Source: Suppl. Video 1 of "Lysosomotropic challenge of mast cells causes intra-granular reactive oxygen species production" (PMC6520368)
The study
The authors treat cultured mouse bone marrow-derived mast cells with mefloquine, an anti-malaria drug that acts on acidic, lysosome-like compartments, and study the production of reactive oxygen species (ROS) and cell death. Mast cells are filled with acidic secretory granules.

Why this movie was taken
It follows granules and ROS together in living cells before and after the drug. Cells were anchored to a glass-bottom dish and preloaded for 30 min with LysoTracker Red DND-99 (red, labels the granules) and CellROX Deep Red (shown in green, reports ROS), then washed and filmed by spinning-disk confocal at 37 °C. Overlap of red and green appears yellow. Single panel, about 12 x 12 µm. The printed clock is hh:mm relative to addition of 20 μM mefloquine at 00:00; it runs from -01:12 to 01:52, about 8 min per frame. The genotype is not stated for this movie, presumably wild type. Brightness may have been rescaled at each time point, as in a related figure; this is not stated for the movie.

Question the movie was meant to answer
Do the granule and ROS signals change after mefloquine, and where in the cell is the ROS signal relative to the granules?

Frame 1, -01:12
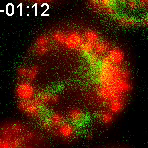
This resting mast cell keeps its acidic secretory granules packed around the nucleus and beneath the plasma membrane. In mast cells generally, a V-ATPase proton pump acidifies these granules, which helps store proteases, histamine and other amines on a serglycin proteoglycan matrix until a stimulus triggers exocytosis. LysoTracker is a weak base that becomes protonated and trapped in them, so its strong, discrete signal shows that the granules still hold their proton gradient and their membranes are largely intact. They form a peripheral ring, with a dense cluster on one flank. Two regions poor in both probes are probably nucleus, perhaps two lobes cut by the optical section.

CellROX already reports a basal level of oxidants, as expected of a metabolically active cell. Its signal lies mostly in patches between granules and along the inner edge of the cluster, with a strand between the two dark regions. Mitochondria are a plausible source, but no marker here identifies them. The limited overlap at the cluster's edge could be granule-associated ROS or simply neighbouring structures blurred together.

Mefloquine, a lipophilic weak base, should accumulate in the same acidic compartments. The test, still 72 minutes away, is whether that load disturbs the granules and whether ROS rises in or beside them.

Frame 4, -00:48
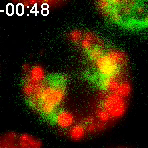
The untreated mast cell keeps rearranging its granules, so they are a mobile store even at rest. LysoTracker still fills discrete, rounded granules, showing that their acidity persists, but the rim beside the upper nuclear lobe has nearly emptied while granules crowd the opposite flanks. Transport along microtubules could do this; so could the cell rolling or drifting through the focal plane, since granules cannot be followed individually at 8-minute spacing. Granule loss at the rim is therefore not evidence of exocytosis.

The CellROX signal has gathered into stronger patches on both sides of the nucleus. One overlaps the flank granule cluster repeatedly across the interval, and another builds up later around granules on the opposite side. Some oxidised probe thus lies in or very near granules before any mefloquine, more clearly than at the start, although other CellROX patches remain granule-poor. A neighbouring cell also brightens, so continued probe oxidation, light exposure or display rescaling may contribute. Later drug effects must exceed this shifting baseline.

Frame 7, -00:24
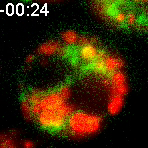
The resting mast cell keeps reshuffling its granules without any sign of lost acidity. LysoTracker-filled granules have returned to the rim around the upper dark region that had nearly emptied, supporting the view that the earlier gap reflected movement or a shifting focal plane rather than secretion. Elsewhere, granules press into a broad flank cluster and an elongated body at the base. These are probably packed neighbours that the optics cannot separate; homotypic fusion is possible but not shown.

CellROX remains uneven. The strong overlap on the right flank fades, then a compact overlapping spot appears farther up the rim, while the opposite cluster stays partly positive with a granule-poor patch at its outer edge. Many of the brightest LysoTracker granules show little CellROX, so spillover between channels cannot easily explain the overlap. Before the drug, then, oxidised probe is associated with only some granules, in places that shift within minutes, with no clear cell-wide rise.

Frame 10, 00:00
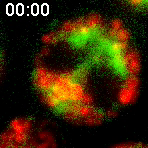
The mast cell reaches drug addition with its acidic granule store still intact: LysoTracker remains concentrated in rim granules and the flank cluster. The large elongated body at the base first looked like rounded granules joined to the flank cluster, then left the plane within about eight minutes, leaving only small, dim granules there. That favours packed, mobile granules or a shifting optical section over a stable fused compartment.

CellROX now reports its strongest signal so far in the granule-poor cytoplasm inside the upper rim, extending between the two presumed nuclear lobes to the flank cluster. Organelles there, perhaps mitochondria, may be oxidising the probe. The band was already prominent 16 minutes earlier and weakened before returning, so a sustained rise is not established, and display rescaling could exaggerate it. The flank cluster also overlaps more with CellROX, while several rim granules show little. Mefloquine has had essentially no time to act, so this is the baseline, with much of the oxidised probe beside granules rather than in them.

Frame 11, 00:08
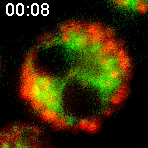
Eight minutes into mefloquine, the mast cell still holds acidic granules: LysoTracker remains strong around much of the rim, with no general loss or obvious swelling. Mefloquine is probably already entering these compartments, but any proton consumption or membrane damage is not yet enough to release the dye on a visible scale.

The left-flank cluster has changed most. Its granules now lie mainly against the plasma membrane, while CellROX dominates the cytoplasm between them and the nucleus, overlapping LysoTracker along the shared border. This could be early local oxidation beside or within some granules. However, the whole cell has shifted and its neighbours look different too, so drug addition may have moved the cells or changed the optical section.

On the opposite side, CellROX has become broader and patchier rather than clearly stronger, and many outer granules still show little of it. A cell-wide ROS rise is therefore not established, and the redistribution remains within the range of pre-drug reshuffling.

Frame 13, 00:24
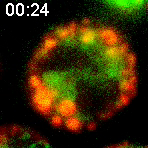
The mast cell's granules now begin to carry oxidised CellROX, the first pattern that hints at a drug response. It starts at 16 minutes along the upper rim, where several granules already combine both probes while the left-flank granules still lie beside a compact CellROX patch with little overlap. By 24 minutes that patch has faded, and both the flank granules and more of the rim are dual-labelled. About two thirds of the granules now outshine their immediate surroundings in CellROX, against roughly a fifth on average before the drug. Mefloquine trapped in the granules may be promoting oxidation there, or oxidised probe may be moving into them. A very bright neighbouring cell could make CellROX look weaker here through display rescaling, but rescaling alone would not shift its balance from cytoplasm to granules.

The rounded flank granules, up to about 1.4 µm across, are no larger than some seen before the drug or at 16 minutes, so osmotic swelling from trapped weak base is not evident. Strong LysoTracker shows they still hold acid, with no widespread rupture. Some lower rim granules remain low in CellROX, so the response is uneven and needs to persist to be convincing.

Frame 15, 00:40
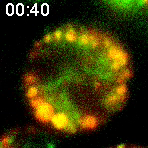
The mast cell's granules now take on oxidised probe throughout the section, so the pattern that began at 16 to 24 minutes has persisted and become general. By 32 minutes nearly every granule that can be picked out carries more CellROX than the cytoplasm around it, and the contrast is stronger still at 40. The two large flank granules brighten at each step, while the cytoplasmic patch between them and the nucleus becomes weaker and more diffuse by 32 minutes and stays low. Display rescaling cannot by itself raise CellROX in granules while lowering it in nearby cytoplasm, and spillover from LysoTracker is unlikely because equally bright granules showed no such match before the drug. Both points favour a real change at the granules.

Mefloquine trapped there may be driving local oxidation, perhaps through the iron-catalysed Fenton chemistry that acidic lysosomes favour (PMC12691970), but already oxidised probe moving in would look similar. The granules still retain LysoTracker in discrete, rounded bodies, so oxidation seems to precede any widespread loss of acidity or rupture. They have not clearly swollen. The response is graded rather than equal: the basal granule and parts of the rim carry less CellROX.

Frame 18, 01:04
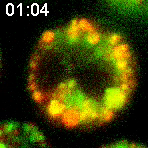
The mast cell keeps oxidised CellROX in nearly all its granules, at a level that is no longer rising overall, and concentrates it most strongly in a few bodies. The clearest case lies on the right flank: a dim, dual-labelled body at 40 minutes gains CellROX at each step and is now about 1.4 µm across, with CellROX near the top of the display. Its LysoTracker has risen too, so it still holds acid. Such a steady gain suits local oxidation in a mefloquine-loaded granule, though fusion, clustering or movement into focus could enlarge and brighten it.

The left-flank granules seemed to merge at 56 minutes but are distinct again, so that was probably close packing. One now carries clearly less CellROX than its neighbour, though still about as much as the flank granules had at 24 minutes, either because a different granule entered the plane or because oxidation varies between granules.

The two nuclear profiles have joined into one crescent, so the cell has probably rolled or the section has changed, and CellROX-rich cytoplasm fills the crescent's hollow. That patch has brightened again, so there is no simple one-way shift into granules. ROS signal now appears both in and beside granules, while most still retain LysoTracker, with no widespread rupture.

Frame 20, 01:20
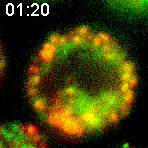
The mast cell now holds oxidised CellROX both in its granules and in a broad area of cytoplasm beside them. The large CellROX-rich body on the right flank is gone by 01:12, leaving a smaller dual-labelled spot about 1 µm across and diffuse signal around it. By 01:20 this diffuse signal joins the CellROX patch between nucleus and base. A leaking granule could spill probe like this, but one moving out of focus or a loose cluster dispersing is equally plausible. The nucleus still appears as one crescent around this patch, and such changes of section make single granules hard to follow. The body's sudden loss therefore weakens my reading of its earlier gain as oxidation in a single granule.

The granule store still holds acid. At the base, LysoTracker now dominates an elongated body about 3 µm long, probably packed granules given how often such bodies have separated; fusion remains possible. Smaller dual-labelled granules line most of the rim, with a CellROX band beneath the upper ones that peaks at 01:12. Overlap at the scale of single granules stays near the level reached by 00:40, so the granule signal has held while the cytoplasmic one grew. Eighty minutes into mefloquine, ROS signal is therefore prominent without widespread granule rupture.

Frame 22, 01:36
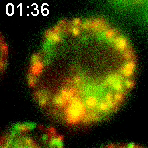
The mast cell's granule oxidation signal holds steady across the cell, with its brightest dual-labelled body now at the base. The elongated, LysoTracker-dominated body gives way by 01:28 to a compact body about 1.8 µm across, rich in both probes, with a LysoTracker-rich tail. It is still there at 01:36, brightest for both probes at its centre and LysoTracker-rich at its edge. Separate granules now lie beside it, which favours packing over a stable fused compartment. The adjacent CellROX-rich spot seen at 01:20 may have joined or moved over the cluster, so new oxidation inside it is not proven; near-saturated signal also hides the true ratio at its core.

CellROX persists throughout in the cytoplasm between nucleus and base, making this a more lasting ROS site than the earlier, fleeting patches. LysoTracker there is dim but not absent, roughly half as bright as in the strongest granules, so small or out-of-focus granules, or some leaked dye, may contribute. Most rim granules carry both probes, but one on the left remains mainly LysoTracker-positive. Mefloquine's probable effect is therefore still uneven, and the granules remain acidic without widespread rupture or visible breakdown of the cell.

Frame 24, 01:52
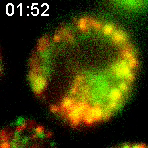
The mast cell ends the movie with oxidised probe in or beside most granules, while its acidic store and rounded outline remain intact. The compact basal body lengthens by 01:44 beside a separate round granule, then becomes a lobed mass about 3 µm across, supporting clustered granules over one fused compartment. Near the left rim, the LysoTracker-dominated granule is replaced by a dual-labelled one at 01:44 and a more CellROX-rich one farther down at 01:52. This could be progressive oxidation of one granule, but its identity is uncertain. CellROX-rich bodies also sharpen on the right flank, while several upper-left granules remain mainly LysoTracker-positive.

The cytoplasmic CellROX patch between nucleus and base persists, perhaps reflecting mitochondria, probe outside granules or granules out of focus. CellROX overlap with granules rose between 16 and 40 minutes after mefloquine and has stayed high for over an hour since, consistent with the drug promoting granule-associated oxidation. The 72 minutes of filming before the drug gave no such trend, so light or time alone is a weaker explanation, although a vehicle-treated cell would be needed to exclude it. Nearly two hours in, no widespread granule rupture is visible; the cell looks intact, but no death marker is present to confirm it.

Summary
Mast cells store mediators in acidic granules, where LysoTracker, a weak base, is trapped by protonation. Mefloquine is also a weak base and should accumulate there. Before the drug (-01:12 to 00:00), this cell kept acidic granules beneath its membrane and in shifting clusters. CellROX, already partly oxidised, lay mainly in granule-poor cytoplasm and overlapped some granules, with its strongest granule-poor band at 00:00. At the scale of single granules the two probes were essentially unrelated throughout these 72 minutes.

After mefloquine, upper-rim granules began to carry both probes at 00:16 and the left flank followed by 00:24. From 00:32 nearly all granules held more CellROX than their surroundings. The overlap was near its maximum by 00:40 and then stayed high to 01:52. From about 00:48 the two nuclear profiles appeared as one crescent, and a CellROX-rich cytoplasmic patch then brightened in its hollow and lasted to the end. Granule clusters repeatedly formed and separated, more like packing or focal shifts than stable fusion. LysoTracker stayed concentrated throughout, so the visible granules remained acidic, without widespread rupture or visible breakdown of the cell.

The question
The movie answers this largely. After mefloquine, CellROX becomes associated with granules: on average about a fifth of granules stood out from their surroundings in CellROX before the drug, about two thirds did at 00:24, and roughly 80 to 100% did from 00:32 onward. The ROS signal is not confined to granules, since a cytoplasmic patch poor in bright granules persists beside them. LysoTracker redistributes but shows no clear overall loss; bright granules saturate the display, so a moderate loss could be hidden. In human skin mast cells, mefloquine does raise granule pH (PMC9804232).

The total rise in ROS cannot be measured, because brightness may be rescaled, the focal plane shifts and pre-drug CellROX already fluctuated. Rescaling or probe spillover does not readily explain the new match with granules, and the flat 72-minute baseline makes light or time alone less likely. One cell and no vehicle control still leave that open, and overlap cannot prove that oxidants form inside granules. No death marker is present here. In the companion film of mefloquine-treated wild-type cells, many become DRAQ7-positive between about 01:00 and 02:30, so this record may stop near the onset of death.

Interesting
1. Granules respond unevenly: at 01:52 right-flank bodies are CellROX-rich while upper-left ones remain mainly LysoTracker-positive. They may differ in age, iron or drug load. I am fairly sure of the variation, less of its cause. Tracking granules in 3D with an iron chelator and maturation markers would test it.

2. CellROX has a lasting site beside the granules, between nucleus and base, where LysoTracker is dim but not absent. It could be mitochondria, oxidised probe released from granules, or granules out of focus. I am confident of the patch but not its identity. A mitochondrial marker, a mitochondria-targeted antioxidant and a granule-leakage reporter such as galectin-3 would help separate these.

3. The lower-left neighbour has almost no CellROX before the drug, gains some by 00:08 and is brightest around 01:12, dimming by 01:52. Many of its CellROX spots lie apart from LysoTracker spots from 00:16 on, unlike those in the central cell. They may be granules that lost acidity but kept oxidised probe, or other organelles. My confidence in the gain is moderate and in its meaning low, as the cell is only partly in view and its plane shifts. A pH-independent granule marker, such as fluorescent serglycin, filmed with both probes would decide.

